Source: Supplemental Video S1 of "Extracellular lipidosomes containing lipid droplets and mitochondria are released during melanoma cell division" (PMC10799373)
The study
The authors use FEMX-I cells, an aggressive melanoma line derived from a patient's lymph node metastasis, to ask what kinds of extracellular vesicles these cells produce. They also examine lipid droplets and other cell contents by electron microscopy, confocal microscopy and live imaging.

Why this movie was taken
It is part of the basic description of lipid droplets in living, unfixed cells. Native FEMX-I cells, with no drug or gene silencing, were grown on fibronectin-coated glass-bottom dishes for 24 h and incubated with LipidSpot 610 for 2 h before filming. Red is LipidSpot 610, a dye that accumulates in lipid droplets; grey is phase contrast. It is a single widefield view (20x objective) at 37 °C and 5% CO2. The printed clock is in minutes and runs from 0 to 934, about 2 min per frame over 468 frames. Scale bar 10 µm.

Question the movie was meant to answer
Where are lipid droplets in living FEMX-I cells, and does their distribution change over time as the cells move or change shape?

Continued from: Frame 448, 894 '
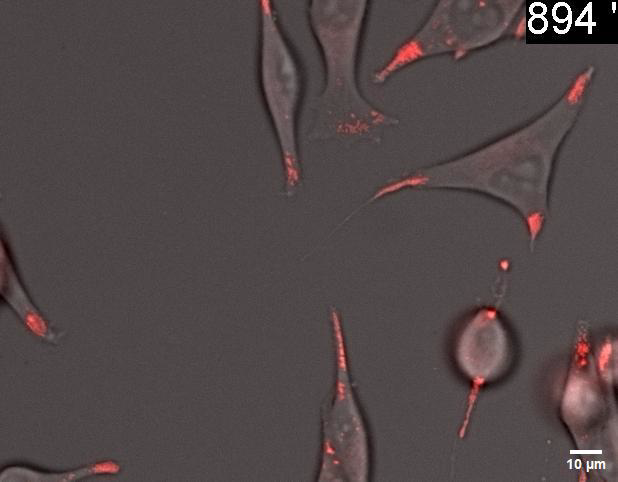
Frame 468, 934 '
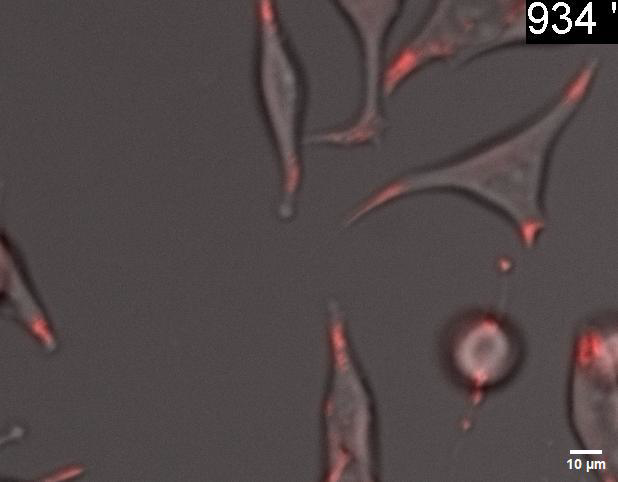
The rounded lower-right cell becomes nearly spherical, its length falling from 1.4 to 1.1 times its width, and splits its remaining processes into droplet-loaded beads. Its upper bulb stays fixed within about 1 µm for 40 min on a thinning thread, with no clear shedding. The lower process separates into beads by 908-914', which merge by 920' and separate again by 934'. This resembles tension-driven pearling of a thin membrane tube, so some droplet movement there is probably passive. Progressive rounding on two retraction fibres makes mitotic entry the likeliest cause: another film from this study shows a FEMX-I cell rounding with such a bead, losing its thread to it and dividing about an hour later. No division is seen here.

The top cell collapses its fan into a narrow neck with a side branch reaching the neighbouring spindle's flank, and its puncta gather near the bend by 928-934'; narrowing probably causes this, although softening focus exaggerates it. The central cell reverses its rear retraction: the loaded end refills part of its retraction fibre, with LipidSpot shifting about 6 µm outward. The left spindle extends a droplet-free tip, again ahead of loading.

Over the movie, droplets favour cell ends, but each store is redistributed as its process grows, thins or retracts. Transport mechanisms remain untested here.

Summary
FEMX-I cells keep their lipid droplets in a few stores at cell ends, which they rebuild as they crawl and change shape. At 0', LipidSpot already marks tapered tips and cortical crescents, while most cell bodies are nearly clear. The central spindle cell keeps both front and rear stores while crawling (198', 348', 610'). Its droplets divide between two leading corners from 772', leaving three loaded ends at 934'.

New protrusions usually start empty. The neighbouring cell's broad protrusion is almost droplet-free at 310', receives puncta by 348' and has a compact cluster from about 368'. Retraction varies: some tips recoil still loaded (198–212'), while other processes lose droplets before they disappear (610–652', 804–816'). Spreading often loosens clusters and narrowing compacts them. Rounding also reorganises stores: a lower-edge cell clears a process and then rounds up (480–586'), and two flat cells later stand near that place. The lower-right cell becomes nearly spherical by 934' as its processes thin into droplet-loaded beads, probably on entering mitosis; no division is seen.

Microtubule transport, cytoplasmic flow and local trapping could all contribute; the movie cannot separate them.

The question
The movie answers the descriptive question clearly for this field: droplets concentrate at cell ends, at both leading and trailing poles, and mostly away from the nucleus (0', 348', 610', 934'). Their distribution does change. They load new ends (310–390'), divide between corners (772–804'), withdraw from thinning processes and sometimes move back out (804–846'). The polarised pattern persists while its details change. In another film from this study, a FEMX-I clone carries LipidSpot-labelled droplets around its nucleus, so the dye itself does not force labelling of cell ends.

The answer is partial for generality and cause. Few cells are followed, some rounded or spread cells have scattered droplets, and focus drifts in and out roughly every 100 min, which makes droplets look alternately fused and punctate. Widefield imaging at 20x cannot count packed droplets, distinguish movement from turnover, or exclude other LipidSpot-stained lipid.

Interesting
1. Droplet loading often lags protrusion: by tens of minutes at 310–368', but only about 10 min at 426–436', when a whole cluster stretched and moved 11 µm in the last 4 min. Stable microtubules may have to enter first, or cytoplasm may be drawn in suddenly. The lag is well supported; its cause is a guess. Imaging microtubules and droplets together, with low-dose nocodazole or kinesin-1 depletion, would test it.

2. Opposite processes of one cell can handle droplets differently: at 772', the lower-right cell's upper store moves outward while its lower store moves inward. Local motor balance or local tension could explain this. I am moderately sure of the independence. Single-droplet tracking, with dynein inhibition or laser cutting of one process, would help.

3. A droplet-loaded bulb on a thinning thread stays in place for about 40 min (894–934'), while the opposite process beads and the cell rounds up. Mitotic rounding may strand droplets on retraction fibres, which could then pearl and be shed as large vesicles; a bead is left behind in this way in the study's film of a dividing cell. Here the beads are clear, but neither shedding nor division is seen. A membrane and a chromatin marker, longer high-resolution imaging and correlative electron microscopy could decide.

